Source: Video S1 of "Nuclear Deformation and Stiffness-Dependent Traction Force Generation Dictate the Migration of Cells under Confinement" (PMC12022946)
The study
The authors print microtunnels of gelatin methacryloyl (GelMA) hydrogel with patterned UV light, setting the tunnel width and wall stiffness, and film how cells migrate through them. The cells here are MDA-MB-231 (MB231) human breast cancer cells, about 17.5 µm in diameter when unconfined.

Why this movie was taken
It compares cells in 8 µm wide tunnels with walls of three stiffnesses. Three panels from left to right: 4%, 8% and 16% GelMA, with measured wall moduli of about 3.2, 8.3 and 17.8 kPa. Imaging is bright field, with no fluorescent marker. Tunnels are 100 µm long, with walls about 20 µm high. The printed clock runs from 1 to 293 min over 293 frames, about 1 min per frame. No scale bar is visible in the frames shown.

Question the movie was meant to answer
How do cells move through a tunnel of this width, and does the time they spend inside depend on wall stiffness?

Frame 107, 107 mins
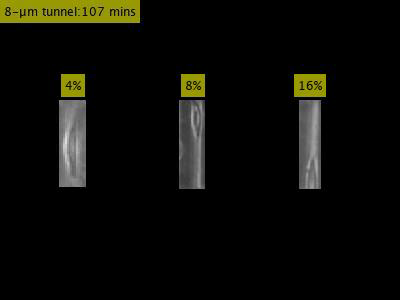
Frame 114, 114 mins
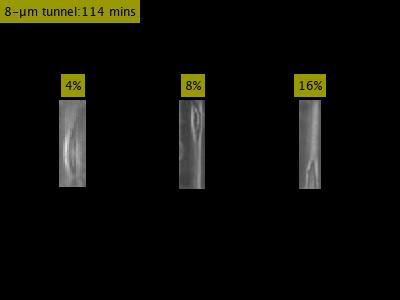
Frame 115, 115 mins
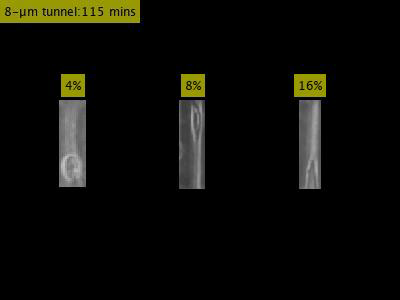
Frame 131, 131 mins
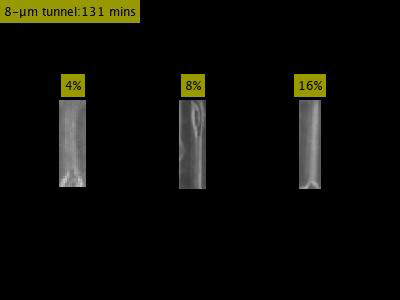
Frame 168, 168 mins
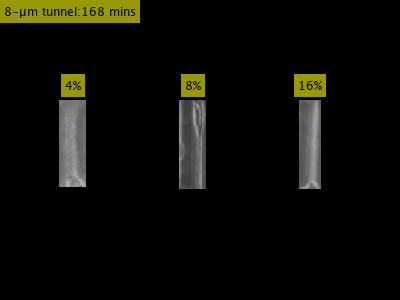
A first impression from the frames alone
Cell crosses most of the tunnel in about 85 min, then waits about 200 min at the exit. Seen: the front comes within about 7 µm of the panel end by ~86 min, but the rear clears only at 285-290 min. The same body had already slid along this channel as a compact shape at 51-65 min. Inference: residence here is set mainly by a failure to leave, not by squeezing. Possible causes are a persistent rear anchor, lost polarity, avoidance of the unconfined space, a narrower exit, or an obstacle outside. If this is common, 'passage time' mixes a transit time with an exit-decision time, and a biphasic stiffness effect could come from the second term. One cell only, and the panel edge is assumed to be the exit.

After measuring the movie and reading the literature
Cell's stuck rear delays its tunnel exit
In one medium-stiffness tunnel a breast cancer cell brought its front close to the end in about 85 minutes, but its rear stayed about 40 micrometres inside for more than two further hours, crept forward, and then pulled out within about five minutes.

A cell crossing a tunnel must push its front out and pull its rear free. In the one cell filmed in the 8 µm, 8% tunnel these steps separate. The cause could not be tested: there is no label and no view beyond the exit.

What is seen. After about 36 min of slow entry the cell slides as a compact body, its rear at 4.75 µm/min (frames 44-52). The front comes within 7 µm of the panel end at frames 83-95 over four thresholds. The rear stays 35-48 µm inside with a fitted speed of 0.02 µm/min until about frame 220, creeps at 0.20 µm/min to 284, retracts at 6.4 µm/min and is gone at 290 (montage). The panel has no repeated frames. The observation stands.

What goes against the first reading. The rear stalls at about frame 62, with the front still about 20 µm short, so the hold does not begin at the exit. The rear also fluctuates: its longest stretch within 8 µm lasts 40-74 min. Across the six MB231 tunnels, the longest hold lies in the exit half in only 2 of 6, both in this movie; in the other four it scored nearer the entrance at most thresholds, though two of those may be inflated by debris or texture. An exit-specific decision is therefore not supported as a general rule.

What does recur. A rear advance of at least 25 µm in 5 frames scored in 6 of 6 MB231 tunnels, clear by eye in five. In 8 µm 16% the rear is fixed about 33 µm from the exit for 35 min, then released. HUVECs retreat gradually (0 of 2 jumps). Two of the jumps take one frame, so a recording gap is possible.

Persistent wall adhesion or friction at the rear is the best account (about 50%, inferred). A pinned nucleus, an exit decision and an outside obstacle remain open.

The paper reports total dwelling time (Fig 2b,c; HUVEC Fig S2) and a single speed, about 5 nm/s at 8% (Fig 5b). It gives no phases, and its model has no exit. This ~289 min cell is below the plotted mean. Free gelatin falls from 12 to 0% as stiffness rises, which matters for any adhesion-based account.

Nearest known work: the same cell line slowing at entry to soft channels, and rear retraction as a regulated limiting step. What is left is modest: in this cell about 70% of the dwelling time followed the front's arrival near the end, so total dwell does not measure transit speed. The 8% tunnel has the longest clearing phase in 3 of 3 movies, but with one chosen cell each and longer total times anyway, that is only a lead.

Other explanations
1. Body or nucleus pinned by the wall or a narrowing, about 20%. For: the wall line bows around the body there. Against: the empty-tunnel ridge fades and broadens at the end instead of narrowing (peak 108 against about 130, width 8 against 4 px). Brightness is only a proxy for width. Needs a nuclear label: not available.
2. Exit decision (lost polarity, avoiding open space), the reader's lead idea, about 10%. For: the front slows as it nears the end. Against: the rear stalls before the front arrives, and in 4 of 6 tunnels the longest hold is not near the exit. Needs the outside view: not available.
3. Obstacle or cell beyond the exit, about 10%. Untestable, cropped.
4. Artefact or panel edge not the exit, about 5%. Freezing and drift excluded here. The edge is only indirectly supported: Fig 2a appears to show the 16% cell of Video S2 and its panel spans about 100 µm by the scale bar; this panel is of similar pixel length.
5. None of these, or a mixture, about 5%.

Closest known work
Nearest opened: PMC11338266 (keyword passages): MDA-MB-231 in compliant hydrogel dumbbell channels; biphasic with channel WIDTH, slowing at ENTRY, rear pushing forces. Same cell line and soft walls; in the passages read no long rear hold near an exit. 
PMC6863396 (keyword): rear retraction in 3D is a regulated positive-feedback step; caveolin-1 loss leaves protrusion but reduces rear movement and lengthens cells. Same kind of limit; no tunnels.
PMC2806915 (keyword): Panc-1 in stiff channels classed as penetrating, invasive (fully inside, then stop or turn) or permeative; no exit time.
PMC3112217 (keyword): permeate-or-turn decisions at tapered channels, MDA-MB-231 included; narrowing, not release.
PMC12675006 (keyword): nothing on exit timing found. PMC8743577: opened, no match. 
PMC12022946 (source): total dwell only.
Search listing only: PMC10881163 (abstract: abrupt trailing-edge retraction in fibroblasts), PMC11062138 (1D migration review).
Left as new: only the timing of this phase split in these published movies.

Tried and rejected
Exit-specific waiting as a general rule: came out against, 2 of 6. Frame repeats or splices for the 8% panel: rejected. Drift: registered, rear stall survives four thresholds. Narrower exit: no narrowing seen. Crops in checks missed the panel and were discarded. Unreliable automatic scores: 5 µm 8% and 5 µm 16% holds at 79-83 µm may be inflated by a fixed bright feature or debris near the entrance (kymographs; montages 17, 18); 5 µm 4% timing shifts with threshold; 8 µm 4% end rows were masked. Clearing times for these come from montages and are approximate. HUVEC 4% holds more than one cell and was not scored.

